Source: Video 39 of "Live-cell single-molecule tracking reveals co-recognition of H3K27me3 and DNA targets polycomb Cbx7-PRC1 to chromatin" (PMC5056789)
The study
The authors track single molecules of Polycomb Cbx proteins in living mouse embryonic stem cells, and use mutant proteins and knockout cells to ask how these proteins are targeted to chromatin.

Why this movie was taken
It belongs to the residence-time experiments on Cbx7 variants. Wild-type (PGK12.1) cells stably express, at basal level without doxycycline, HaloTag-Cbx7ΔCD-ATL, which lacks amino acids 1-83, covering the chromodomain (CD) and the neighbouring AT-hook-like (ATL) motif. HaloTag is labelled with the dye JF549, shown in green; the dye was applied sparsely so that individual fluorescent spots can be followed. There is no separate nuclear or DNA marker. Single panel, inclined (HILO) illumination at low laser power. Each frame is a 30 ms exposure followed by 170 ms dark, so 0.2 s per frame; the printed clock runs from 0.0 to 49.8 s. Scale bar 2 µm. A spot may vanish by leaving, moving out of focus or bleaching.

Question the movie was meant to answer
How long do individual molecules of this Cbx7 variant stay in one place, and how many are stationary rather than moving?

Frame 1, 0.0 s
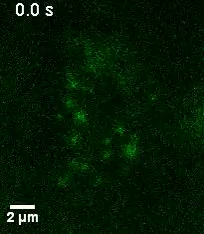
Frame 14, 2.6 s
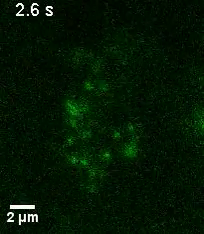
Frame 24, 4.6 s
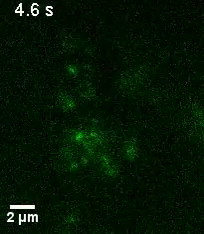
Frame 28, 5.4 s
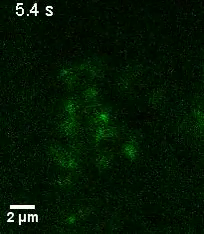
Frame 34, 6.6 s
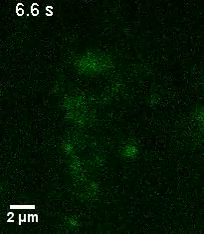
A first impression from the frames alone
One site retains the chromodomain- and ATL-less variant throughout the movie. Seen: signal recurs within about 0.6 µm for 49.8 s while most other foci are redrawn in a few tenths of a second. The focus is about twice as wide as compact foci, starts with roughly four times their signal, and fades gradually with no single step to nothing. Inference: several labelled molecules are held or exchanged there, though contact with H3K27me3 and DNA should be lost. The C-terminal box should still join Ring1b. Ring1b is thought to take one Cbx subunit at a time, so the anchor would then have to be another PRC1 contact, such as Ring1b with the nucleosome or Phc polymerisation, and not endogenous Cbx7 in the same complex. The marginal position also allows a perinuclear granule or dye aggregate.

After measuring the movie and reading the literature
Fixed bright focus is probably a granule
One wide bright spot does stay put through all 50 seconds in this one cell, but it lies at the edge of the nucleus and broad long-lived objects also appear in a cell whose tag carries no Cbx7, so a fluorescent granule or clump is more likely than a Polycomb binding site, although the decisive stains were not made.

What could not be tested comes first. This movie has no DNA marker, and the paper offers no dye-only or unlabelled cell and no version of this variant without its Ring1b-binding box. The identity of the focus is therefore inferred.

What is seen is firm, for one focus in one cell. It is above background in 250 of 250 frames; no other site in the nuclear area passes 0.64. It does not drift. It is about 1.4-1.8 times as wide as other spots and starts 4-14 times as bright as compact ones. It fades smoothly and never reaches zero. Simulations with 4 or 8 equal molecules give clearer steps than observed; about 12 or more, or a continuous source, fit. So it is not one long-bound molecule.

A Polycomb site that holds a protein lacking both its chromodomain and its DNA-binding motif would be surprising, since the authors find only 1.3% stably bound, for 4.6 s. Nothing measured supports it. The focus is at the edge of the area swept by moving spots, slightly beyond where nuclear intensity halves but within the reach of the outermost spots, so inside or outside cannot be decided. Broad long-lived objects occur in 3 of 5 other movies, one cell each: HaloTag-NLS, which has no Cbx7 on the tag; Cbx7 in Ring1a/Ring1b knockout cells; and the same variant in Video 36, there outside the nucleus but in only 75% of frames. Neither Cbx7 nor Ring1b is thus needed for such objects in general. Whether they are the same kind of thing as this focus is untested.

Several measurements go against the granule view or weaken it. No broad object is seen in Videos 27 and 38; Video 27 is the chromodomain alone, without the box, as a Ring1b anchor would predict, though one cell is little evidence. One of the three broad objects in the knockout cell lies among nuclear spots, where full-length Cbx7 may really bind. The focus fades faster than the nucleus with local background, but the intervals overlap with constant background, so fading does not decide. The immunoblot lane of this variant also seems to carry an unmarked band near full-length size, leaving a minor further rival.

I judge a granule or a clump of dye or protein most likely (about 65%), a nuclear aggregate or out-of-focus rim signal next (22%), and Polycomb retention unlikely (about 7%). The text and figures read do not mention the focus, and the Methods part read describes no nuclear mask. The nearest opened paper sees about a hundred Polycomb bodies per nucleus, unlike this single broad object. The use is a caution: such objects might enter the tail of a survival curve, which was not tested.

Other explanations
(a) Nuclear aggregate or out-of-focus nuclear-rim signal without Polycomb meaning, about 22%: broad, at the rim; nothing here separates it from the leading view. (b) Polycomb site holding the variant through Ring1b or Phc, about 7%. For: possibly inside the nucleus; chromodomain-only cell, lacking the box, shows none (0 of 1); a constant-background fade agrees with the nuclear pool. Against: only 1 such site, whereas ES nuclei hold about one hundred Polycomb bodies; broad long-lived objects also occur in 1 of 1 Ring1a/Ring1b knockout cell and 1 of 1 HaloTag-NLS cell, so neither Ring1b nor Cbx7 is needed for such objects in general. Caveat: the knockout cell carries full-length Cbx7, which may be truly bound, and one of its 3 broad objects lies in a spot-rich area (activity 0.64). (c) Retention of a larger HaloTag protein: in the immunoblot the lane of this variant shows, besides the marked band, an unmarked band near full-length Cbx7 size (my reading by eye); lane spill or cross-reaction is possible; about 3%. (d) One stably bound molecule: contradicted by width, brightness and lack of a final step. (e) Noise, repeated frames, drift: excluded.

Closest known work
Nearest opened: PMC7873255, PRC1 tracking in mouse ES cells (passages): CBX7 and PCGF2 about 18% bound; about one hundred RING1B Polycomb bodies per nucleus with slower, less complete FRAP recovery. Same cell type and dye; differs in endogenous full-length proteins and many small nuclear foci, not one broad edge object. PMC5056789 (source, opened): same construct, very little stable binding, no focus described. PMC5621771 (opened, passages): labelling protocol of the same group, one wash then 30 min; the passages do not discuss granules or nonspecific dye. PMC10366532 (abstract only, not opened): PRC1 condensates. PMC8973892 (abstract only, not opened): autofluorescent granules in microglia. What is left as new: only that this example movie contains one such fixed object; no new biology is shown. That granules and free dye give puncta is general knowledge; I opened no paper showing it in these cells.

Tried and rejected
Fade-rate argument: first looked clear (0.027 versus 0.015/s for the whole nucleus), but near the focus and with a constant background the intervals overlap, so it is dropped as decisive. A weaker fixed object away from the nucleus fades at 0.022/s (0.017-0.027), which overlaps both. Step counting alone is inconclusive. First rim estimate was spoiled by the exclusion zone round the focus; the intensity half-drop is itself noisy, and rows 135-150 are contaminated by the focus. My first count of 2 of 5 movies missed the lowest rows of Video 32; the rerun gives 3 of 5. The persistence test can see true long sites: in Video 32 it finds 6 compact ones, up to 0.98 of frames, and 1 in Video 38.

